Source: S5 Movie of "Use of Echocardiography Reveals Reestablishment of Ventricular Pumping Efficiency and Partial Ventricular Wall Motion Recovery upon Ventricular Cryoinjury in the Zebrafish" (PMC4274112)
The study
The authors use 2D ultrasound to measure how well the ventricle pumps and how its wall segments move in living, anaesthetised adult zebrafish, before and after a freezing injury (cryoinjury) of the ventricle or a sham operation.

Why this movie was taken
It belongs to the sham control series. The pericardial wall was opened but the heart was not frozen. The same fish was filmed before surgery (S3), 3 days after (S4) and here 7 days after ("Sham, 7 dpm"; dpm, days postmanipulation). Greyscale 2D ultrasound, one panel, sagittal section, head to the right, ventral side up; no fluorescent marker. V = ventricle. A yellow arrow is present in the first frame but not the last; this caption does not explain it, but in S4 an arrow marks the sham operation. Depth scale at right in mm. No clock is printed; the caption gives 48 Hz, the methods 40 frames per second, and the screen reads 48 MHz, so timing is unsure. The strain of this fish is not stated.

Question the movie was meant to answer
How does the ventricle beat 7 days after a sham operation, compared with the same fish at the earlier time points?

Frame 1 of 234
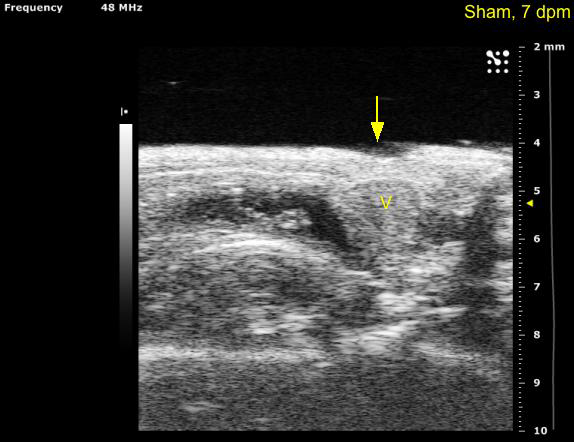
The heart of an adult zebrafish lies just under the ventral body wall, in its pericardial sac. Blood returning from the body collects in the sinus venosus, passes to a single atrium, then to a single ventricle, which ejects it into the elastic bulbus arteriosus and on to the gills. The ventricle is a thin compact muscle layer around a sponge of trabeculae, so contraction both draws in the outer wall and squeezes blood from the spaces between muscle strands.

In this fish the pericardium was opened seven days ago but the muscle was never frozen. The movie therefore asks whether opening the chest alone disturbs pumping, the baseline needed to attribute any deficit after cryoinjury to lost myocardium.

The ventricle (V) appears as evenly speckled tissue beneath the body wall, bordered on its tail side by an echo-poor band, probably fluid. Its lumen is hard to separate from muscle, as expected if trabeculae and nucleated red cells both scatter high-frequency sound. Under the arrow the body surface has a shallow, echo-poor notch, probably the incision site still healing. No discrete lesion stands out in the ventricle, but one frame cannot give the phase of the beat or how well the wall moves.

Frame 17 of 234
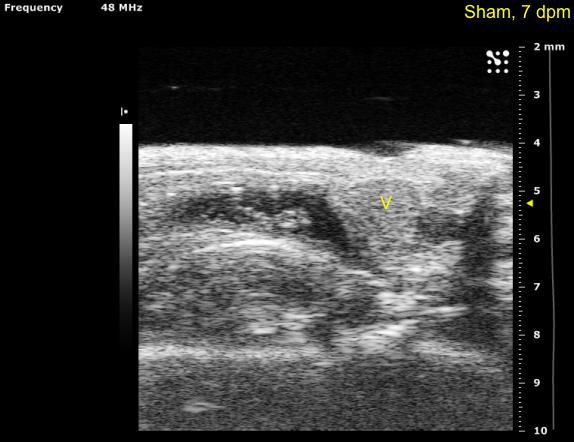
The ventricle has only just begun to move by the end of this interval, because the first eleven frames are one held picture. In the last few frames the echo texture deep in the ventricle, where atrial blood would enter, starts changing fast while the viscera stay almost constant. This is probably the first inflow, or the first stretch of the trabecular sponge around it.

The tail-side wall has not yet shifted by a measurable amount, so filling is at most beginning. The echo-poor pocket on the head side is probably the bulbus arteriosus: it has the same relation to the ventricle as the chamber labelled as bulbus when this fish was filmed before surgery. Its contents do not yet stream headward.

The body wall over the ventricle has started a slight tailward drift, about 0.02 mm, which carries the heart with it. The gap in the bright body wall holds weakly scattering material, perhaps healing tissue, directly over the ventricle. Stillness in the held frames says nothing about pumping.

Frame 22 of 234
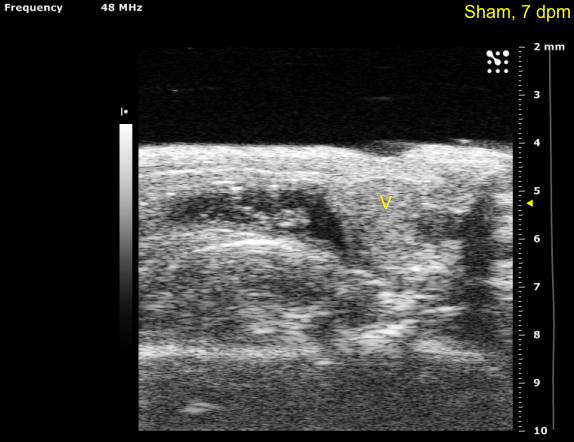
The ventricle is probably filling: its tail-side half moves tailward at about 0.01 mm per frame, and the echo-poor space at its deep tail-side end loses roughly half of its darkest area as the wall spreads toward it. The texture deep in the ventricle, and then in its centre, changes much faster than the surrounding tissue, as expected if blood pours in from the atrium and between the trabeculae. In other adult zebrafish most ventricular filling happens during atrial contraction (PMC5278526), which would suit so brisk a start, though no atrial wall can be traced here.

The wall itself travels only about 0.02 to 0.05 mm. Part of that is shared, because the body wall over the heart also shifts about 0.02 mm tailward. The texture changes are a better sign of inflow than the outline.

The head-side pocket, probably the bulbus, shows some flicker but no sustained headward streaming, so ejection has not started. This is one part of a beat and cannot show how strongly the ventricle pumps.

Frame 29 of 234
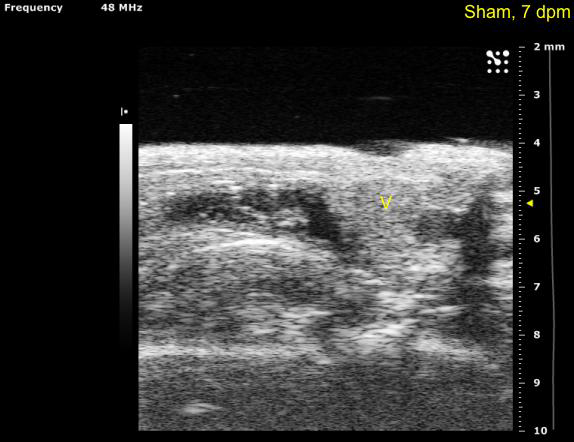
The ventricle is still actively filling rather than resting. The texture in its centre changes fastest around frame 25, and its tail-side wall moves about 0.05 mm farther tailward, while neighbouring viscera shift only about 0.01 mm. Blood spreading through the trabecular sponge would stir the interior in this way with little outward movement of the compact wall.

The tissue just dorsal to the ventricle and bulbus brightens steadily and reaches its brightest near frame 28. The labelled recording of this fish before surgery shows a comparable brightening in the atrial region while the ventricle fills. The atrium may therefore be emptying and its muscle bunching together, but its wall cannot be followed here.

The body wall over the heart also moves about 0.03 mm tailward, so part of the ventricular shift is carried by the whole region, perhaps by breathing movement. The bulbus shows no sustained fast streaming, so no ejection is visible yet and stroke size remains unmeasured.

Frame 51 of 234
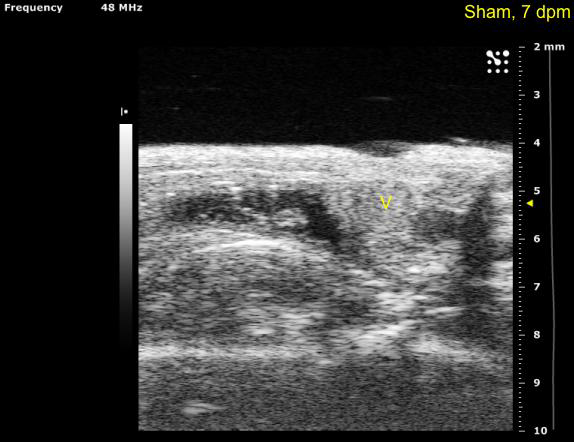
The ventricle completes its filling and then ejects. Its tail-side wall reaches its most tailward position, about 0.15 mm from the start, near frames 38 to 46. From about frame 36 the speckle in the head-side pocket begins streaming headward, at roughly 0.04 to 0.07 mm per frame at first. This is the clearest sign of systole: blood leaves the trabecular sponge and enters the pocket, which is therefore probably the bulbus arteriosus.

The pocket also darkens, becomes domed, and looks larger, from about 0.42 to 0.47 mm² in section. This fits an elastic bulbus taking up the stroke, though darkening alone would enlarge its apparent outline.

The outer ventricular wall barely moves inward while blood is already leaving. Roughly 0.10 mm of its tailward excursion was shared with the body wall above, so whole-region motion hides part of the heart's own shortening, and a spongy ventricle can also empty from between its trabeculae. The space at the deep tail-side end is almost closed by frame 46.

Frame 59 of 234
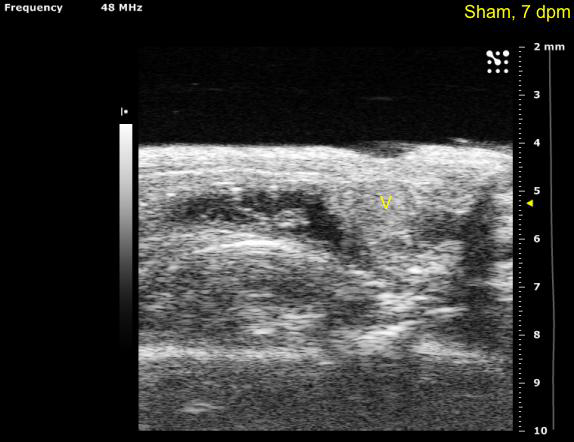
The ventricle is in the later part of the ejection already under way, not at its start. Blood still streams headward through the bulbus, more slowly than before, at about 0.03 mm per frame. At the same time the tail-side wall draws headward by about 0.04 mm, and the echo-poor space at its deep end begins to reopen. Muscle squeezing blood out from between the trabeculae would pull the outer wall inward, and pericardial fluid could occupy the space it leaves; an expanding atrium could do so too.

The wall movement is not all the heart's own. The body wall over the ventricle moves headward by nearly the same amount, about 0.03 mm, so shortening of the outer wall remains hard to isolate. Streaming in the bulbus is the stronger evidence, because the fixed tissue around it does not stream.

The bulbus looks slightly smaller than at its fullest, as expected if outflow toward the gills now exceeds what the ventricle adds. The stroke is visible here but its volume cannot be measured.

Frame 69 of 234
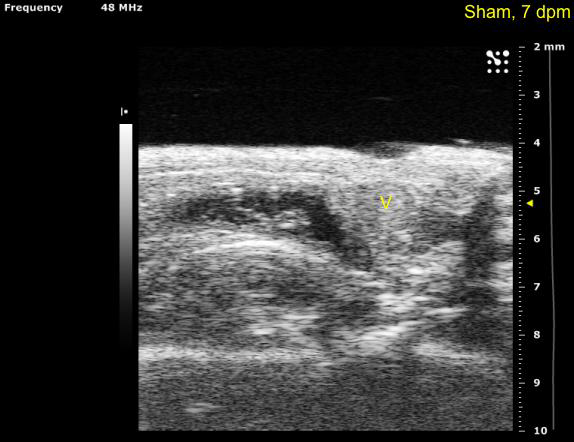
The ventricle finishes ejecting. Fast streaming in the bulbus dies away between about frames 60 and 66, and only a slow headward drift of about 0.01 mm per frame remains. The bulbus shrinks slightly and turns a little greyer, as an elastic chamber would while passing its stored blood on toward the gills.

The ventricle's tail-side wall settles headward by another 0.04 mm or so, about half of it shared with the body wall, and the echo-poor space beside its deep end opens into a smooth, rounded pocket. The ventricle is therefore probably near its smallest size. The pocket may hold pericardial fluid filling in behind the wall. Blood in a refilling atrium is an alternative, since it stays less echo-free than the band above it.

Texture inside the ventricle also calms, which fits blood ceasing to move between trabeculae. Opening of the deep space at the time outflow stops makes a real contraction more likely than a chance slip through the plane.

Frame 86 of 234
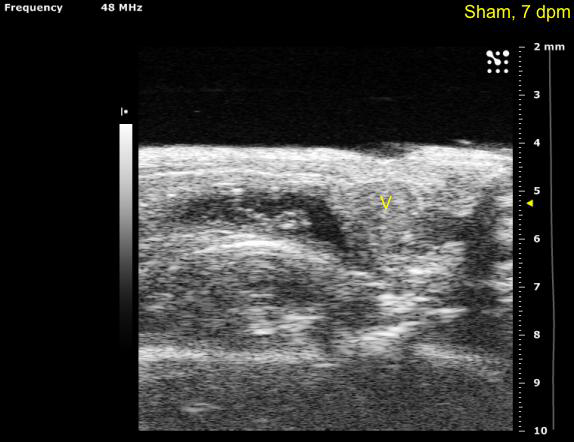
The ventricle rests between ejection and the next filling, and it has not visibly spread back out. Its tail-side wall stays near the inward position it reached at the end of ejection. The rounded space at its deep end loses about a quarter of its darker area and becomes patchier, but the wall does not push into it, so this is not clear evidence of relaxation. Muscle tension may well be falling, but these images show only shape and motion.

Texture in the ventricle changes slowly, and the speckle in the bulbus creeps headward at about 0.01 mm per frame. The bulbus continues to shrink slightly and turn greyer. An elastic reservoir emptying toward the gills would behave this way, keeping flow going while the ventricle is quiet.

Little early expansion is expected in adult zebrafish, whose ventricles fill mainly when the atrium contracts (PMC5278526). A quiet interval after ejection therefore does not suggest damage from the sham operation.

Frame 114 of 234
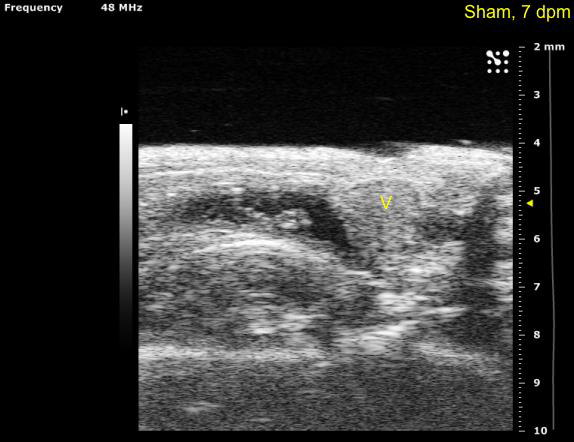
The ventricle remains in its pause with the outer wall held inward, and no inflow or ejection appears for nearly all of these frames. Its tail-side wall creeps headward by only about 0.02 mm, and the echo-poor space at its deep end recovers its size by about frame 95 rather than closing. Texture in the centre of the ventricle is at its calmest near frame 100, as expected when little blood moves through the trabecular sponge.

The bulbus drains slowly: its speckle drifts headward at 0.005 to 0.01 mm per frame, and its outline is smallest near frames 95 to 105. Elastic recoil there probably keeps some blood moving toward the gills while the pump rests.

In the last few frames the body wall over the heart begins a small tailward drift, resembling the movement early in the movie, while the ventricle has hardly changed. That regional motion may come from breathing, and it can be mistaken for movement of the ventricular wall. A long pause is plausible under anaesthesia and is not a sign of sham damage.

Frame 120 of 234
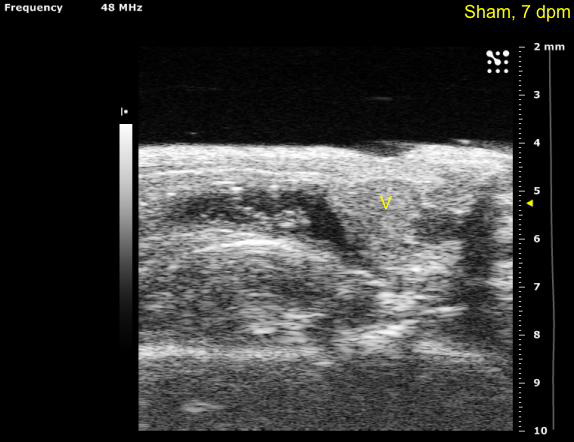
The ventricle begins to fill again, rather than contract. Texture in its deep part starts changing quickly at about frame 115, and a small abrupt shift follows at frames 118 to 119, when the tail-side half starts moving tailward at about 0.01 mm per frame. The band beside it narrows slightly midway along the wall, as expected if the ventricle swells with inflow. Tissue dorsal to the ventricle and bulbus brightens together with this change, which may be an atrium contracting and bunching its muscle, though no atrial wall can be followed.

The previous filling began in the same way about 101 frames earlier, with the same tissue positions, so the heart has probably completed one whole cycle. The echo-poor space at the deep end has not yet closed.

The bulbus flickers but does not stream steadily headward, so there is no ejection at this point. The body wall over the heart is also moving tailward by about 0.02 mm, which accounts for part of the wall shift.

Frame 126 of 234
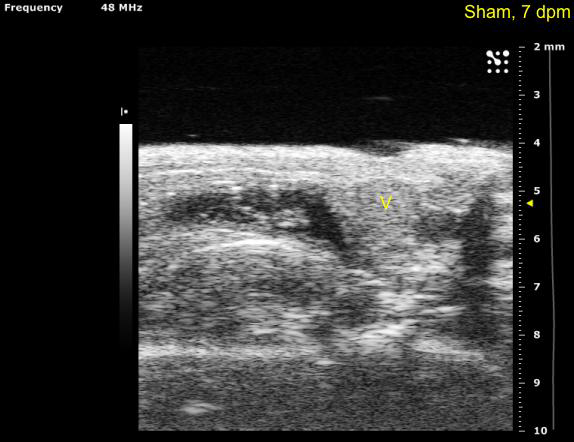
The ventricle continues to fill. Its interior texture changes very fast, in the deep part first and now throughout the centre, and its tail-side wall advances another 0.03 mm or so tailward. The darkest part of the echo-poor space at its deep end shrinks by about half and is replaced by grey, patchy echoes. A ventricle spreading into the space as its trabecular sponge takes up blood would do this; an atrium emptying there, or slight motion through the plane, remains possible.

The tissue dorsal to the ventricle and bulbus keeps brightening, as it did during the previous filling. If this is the atrium, its muscle is probably shortening as it drives blood into the ventricle, the main mode of filling in other adult zebrafish (PMC5278526).

The bulbus shows no sustained fast headward streaming, so the ventricle is not ejecting. The body wall over the heart drifts about 0.02 mm tailward over the same frames, so the wall shift is only partly the ventricle's own.

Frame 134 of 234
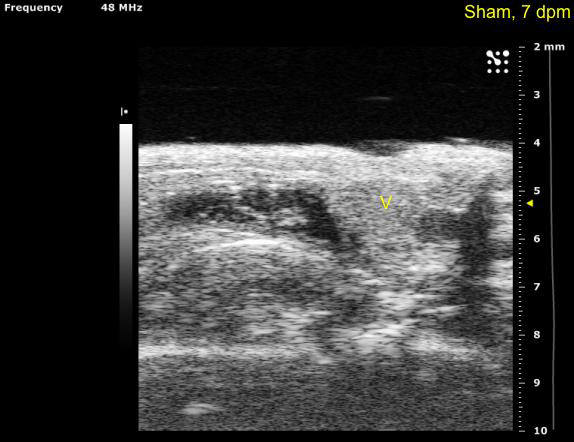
The ventricle finishes filling here; it is approaching its largest size, not its most contracted one. Its tail-side wall moves about another 0.05 mm tailward, and the truly echo-poor part of the space at its deep end almost disappears, leaving a small grey, rounded remnant. Fast texture change deep in the ventricle dies down after about frame 131, which probably marks the end of strong inflow through the atrioventricular region.

The tissue dorsal to the ventricle and bulbus passes its brightest point near frame 130 and starts to fade. If that brightening is contracted atrial muscle, the atrium is beginning to relax.

The body wall over the heart also moves about 0.05 mm tailward, so most of the wall's displacement could be shared regional motion. The closing space and the calming interior are therefore better evidence of filling than displacement alone. Speckle in the bulbus stays nearly in place, so ejection has not begun.

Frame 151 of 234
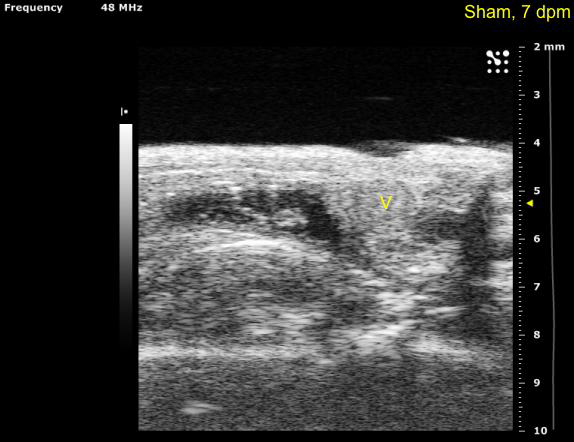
The ventricle ejects its second visible stroke. From about frame 136 the speckle in the head-side pocket, probably the bulbus, breaks into rapid headward streaming at roughly 0.03 to 0.05 mm per frame, about 100 frames after the same event in the previous beat. The bulbus becomes darker and domed, and its apparent section grows from about 0.43 to 0.47 mm² before slipping back. This fits an elastic chamber accepting blood from the ventricle, although darkening contributes to the larger outline.

The tail-side wall reaches its most tailward position near frame 140 and then only starts to return, by about 0.01 to 0.03 mm. Early outflow thus comes with little inward travel of the outer wall, as the body wall carries the heart tailward at the same time and the trabeculae may do much of the squeezing.

The space at the deep end stays nearly closed and grey throughout. Tissue texture resembles that in the first beat while the blood speckle in the bulbus differs, so this is a separate beat, not repeated footage.

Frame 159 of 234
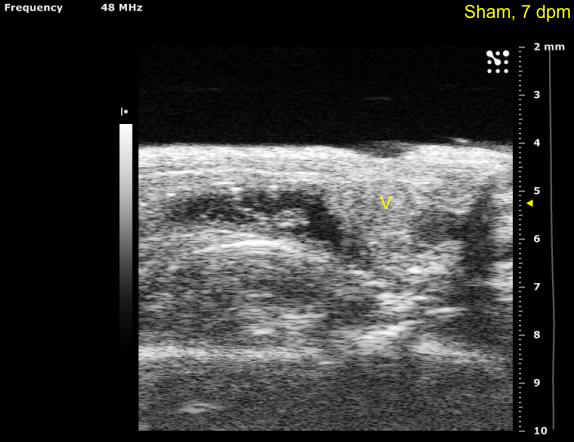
The ventricle is still ejecting, in the later part of the stroke. Speckle in the bulbus streams headward at about 0.03 mm per frame, and the bulbus looks smaller, about 0.40 mm² in section against 0.45 at the start, so more blood probably leaves it toward the gills than the weakening ventricular stroke supplies.

The ventricle's tail-side wall has started back headward, by about 0.02 to 0.04 mm. The echo-poor space at its deep end is reopening: its darker area roughly doubles, from being almost closed. The outer wall retreating as the trabecular sponge empties would make room there for pericardial fluid, or for an atrium beginning to refill.

The body wall over the heart moves headward by about 0.03 mm as well, so the heart's own shortening cannot be separated from motion of the whole region. Texture in the centre of the ventricle is calming, which fits less blood leaving the sponge.

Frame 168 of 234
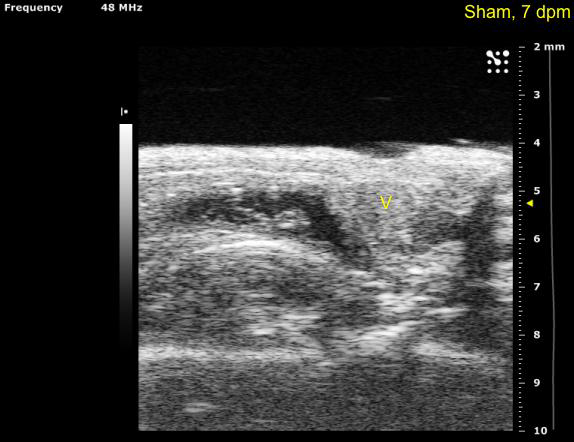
The ventricle completes this ejection. Fast streaming in the bulbus stops between about frames 160 and 166 and gives way to a slow headward drift of about 0.01 mm per frame. At the same time the ventricle's tail-side wall moves some 0.06 mm headward and the space at its deep end fills out into a distinct, smooth-ended echo-poor pocket. The deep space had opened in the same way when outflow ended in the previous beat, about 100 frames earlier, so its opening belongs to late systole and not to an irregular slip of the plane.

A smaller, emptied ventricle would leave such a space for pericardial fluid; an atrium filling there remains possible, since the pocket stays greyer than the band above. The body wall contributes about 0.03 mm of the headward shift.

The bulbus turns greyer and shrinks slightly, as expected when the valve between ventricle and bulbus has closed and elastic recoil passes blood on to the gills. The valve itself is not resolved.

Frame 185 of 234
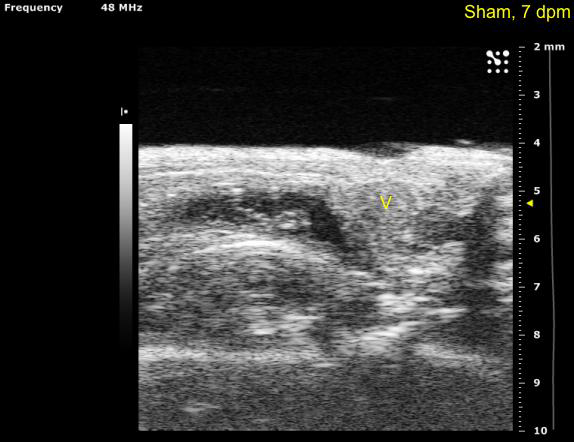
The ventricle is quiet, in the pause after ejection. Its tail-side wall keeps the inward position it reached, creeping only about 0.02 mm farther headward, so the chamber does not visibly spread back. The space at its deep end becomes somewhat patchier, losing about 15% of its darker area, but it stays open; this is too little to show refilling.

Texture inside the ventricle changes slowly, and speckle in the bulbus drifts headward at 0.005 to 0.01 mm per frame while its section shrinks from about 0.37 to 0.33 mm². The elastic bulbus is probably returning its stored blood to the circulation while the pump rests, which smooths flow to the gills.

The same sequence followed the previous ejection about 100 frames earlier. Its repetition with the bulbus in the same phase makes a cardiac cycle more likely than slow drift, and nothing here suggests that the wall was weakened by the sham operation.

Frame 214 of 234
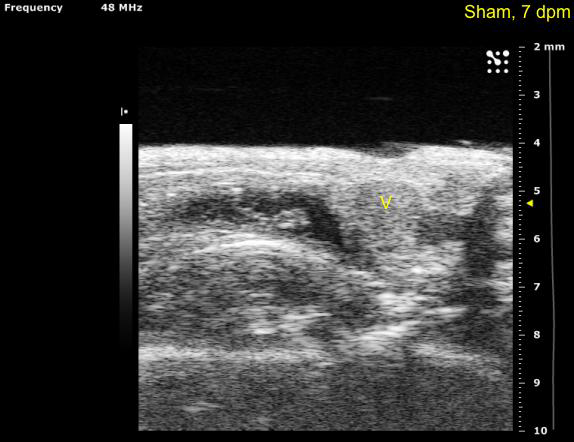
The ventricle first stays in its pause, with the deep tail-side space wide open near frames 195 to 200, then starts filling for the third time. From about frame 200 its interior texture changes rapidly, its tail-side wall moves about 0.08 mm tailward by frame 214, and the deep space loses roughly a third of its darkest area. The tissue dorsal to the ventricle and bulbus brightens in step, probably the atrium contracting, as in the earlier fillings.

This filling begins only about 84 frames after the last one, against about 101 before, so the interval between beats has shortened. Some irregularity is plausible under anaesthesia, but two intervals cannot show a trend.

The body wall over the heart does not begin its own tailward drift until about frames 211 to 214, later than the ventricle. The two movements therefore have separate timing, and the wall shift here belongs to the heart itself. The slower regional motion may be breathing. No sustained fast streaming is seen yet in the bulbus.

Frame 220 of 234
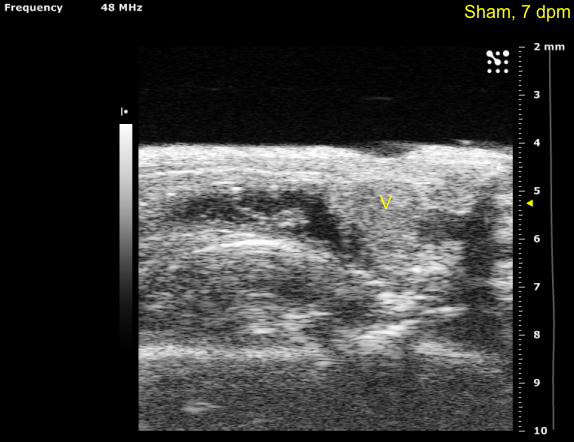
The ventricle completes its filling and has probably reached the brief interval before ejection. Fast texture change in its deep part falls off between about frames 214 and 219, its tail-side wall moves a few hundredths of a millimetre farther tailward, and the echo-poor space at its deep end closes further, leaving a small grey, rounded remnant just headward of the band. The wall is therefore spreading outward, not drawing in.

The faint brighter line between the remnant and the band could be the compact ventricular wall, the pericardial lining or a thin atrial wall; it is barely above speckle and cannot be assigned. Tissue dorsal to the ventricle and bulbus starts to fade from its brightest, as it did when earlier fillings ended.

The body wall now begins its tailward drift too, about 0.02 mm, and adds to the wall shift. Speckle in the bulbus is still almost stationary, so outflow has not started.

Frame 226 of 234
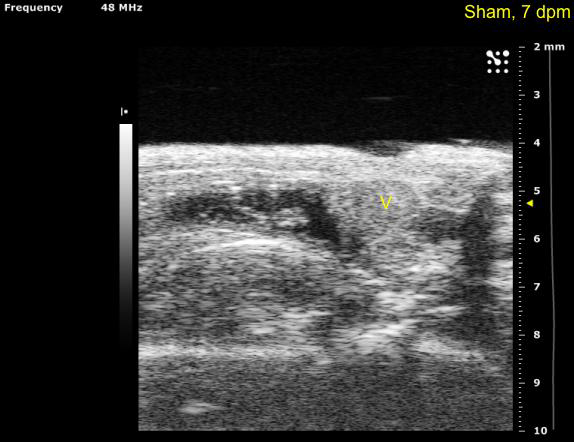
The ventricle begins its third visible ejection. At about frame 222 the speckle in the bulbus changes abruptly from nearly stationary to streaming headward, at roughly 0.02 to 0.04 mm per frame in these first frames. The bulbus also starts to darken and enlarge slightly. Blood is therefore leaving the ventricle, although its outer wall shows little inward movement so far.

That mismatch has accompanied each ejection. The trabecular sponge may expel blood before the compact wall visibly retreats, and the body wall is carrying the whole region about 0.02 mm tailward at this moment, which hides any small headward movement. The deep tail-side space stays small and patchy, as expected near the end of filling and the start of ejection.

Outflow starts about 86 frames after the previous onset, compared with 100 before that, matching the shorter filling interval. The beat came earlier as a whole, so one part of the cycle was not simply skipped.

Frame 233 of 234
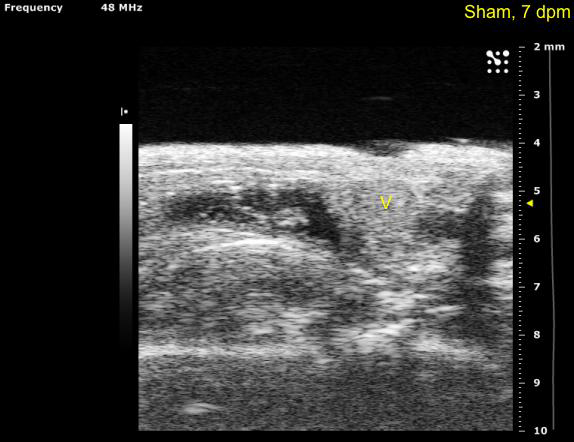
The movie ends with the ventricle still ejecting. Speckle in the bulbus streams headward at about 0.05 mm per frame, and the bulbus becomes darker and larger, from about 0.39 to 0.44 mm² in section, as an elastic outflow chamber would when it takes up a stroke. The tail-side wall stays almost in place while the body wall moves another 0.02 mm tailward, so the ventricle may be drawing slightly inward relative to its surroundings.

The deep tail-side space remains nearly closed, with a small even grey remnant beside the wall; it opened late in the two earlier ejections, and this stroke has not reached that stage. The faint line beside it recurs but cannot be assigned to atrium, pericardium or ventricular wall.

Across the movie the ventricle repeated an ordered cycle of filling, ejection and rest, with outflow beginning three times. The sham-operated heart therefore still pumps at seven days. The poorly outlined wall gives no ejection fraction, and uncertain timing gives no heart rate.

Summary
In zebrafish, the atrium fills a single ventricle, whose compact wall and trabecular sponge squeeze blood into the elastic bulbus and on to the gills. Here the ventricle lies beneath a shallow body-wall notch, probably the healing incision, with an echo-poor band, perhaps pericardial fluid, on its tail side and an echo-poor chamber, probably the bulbus, on its head side.

After eleven held frames the heart runs through two complete strokes and begins a third. In each, the ventricle first fills (frames about 14 to 35, 115 to 135 and 200 to 221): its interior texture changes rapidly, its tail-side wall moves tailward, and the space at its deep end closes. It then ejects (about 36 to 62, 136 to 162, and from 222): blood speckle streams headward through the bulbus at roughly 0.03 to 0.07 mm per frame, slowing as each completed stroke ends. The deep space reopens late in each completed ejection. A pause follows, in which the wall stays inward and the bulbus drains slowly. Wall excursion is only about 0.15 mm, of which about 0.10 mm is shared with the body wall, so bulbus flow shows the beat better than the outline.

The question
Seven days after the sham operation the ventricle fills and ejects in an ordered cycle, with no discrete lesion. Outflow begins 100 and then about 86 frames apart. Comparable events in the same fish are about 105 to 115 frames apart before surgery and about 135 at 3 days. If all three movies play at one rate, the heart is not slower at 7 days; anaesthesia could explain the differences. The quoted 40 to 48 frames per second would give only about 24 to 33 beats per minute, well below the mean rates of about 63 to 125 reported under tricaine (PMC5278526), so playback is probably slowed, or anaesthesia deep. The epicardial outline is too incomplete for stroke volume or ejection fraction, so normal pumping is supported in its sequence, not proved in its strength.

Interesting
1. The ventricle stays small after ejection and enlarges mainly just before the next one. This suits filling driven by atrial contraction, known in adult zebrafish (PMC5278526). Tissue dorsal to the ventricle and bulbus brightens during each filling, near frames 28, 130 and 214, and the labelled atrial region does so before surgery; it may be contracting atrial muscle. Confidence is moderate. Pulsed Doppler at the atrioventricular valve would test it.

2. The body wall over the heart moves about 0.1 mm tailward and back roughly every 101 frames. It is nearly in step with the first two beats, but the third filling starts about 10 frames before it. Two rhythms, heartbeat and perhaps breathing, therefore overlap and can distort wall-motion scores. I am fairly sure of the separate timing, unsure of its cause; ECG with opercular recording would show it.

3. The deep tail-side space closes with filling and reopens late in ejection. Pericardial fluid displaced by the ventricle explains this simply, but an atrium emptying and refilling would have the same timing. Colour Doppler or microbubbles would separate them.

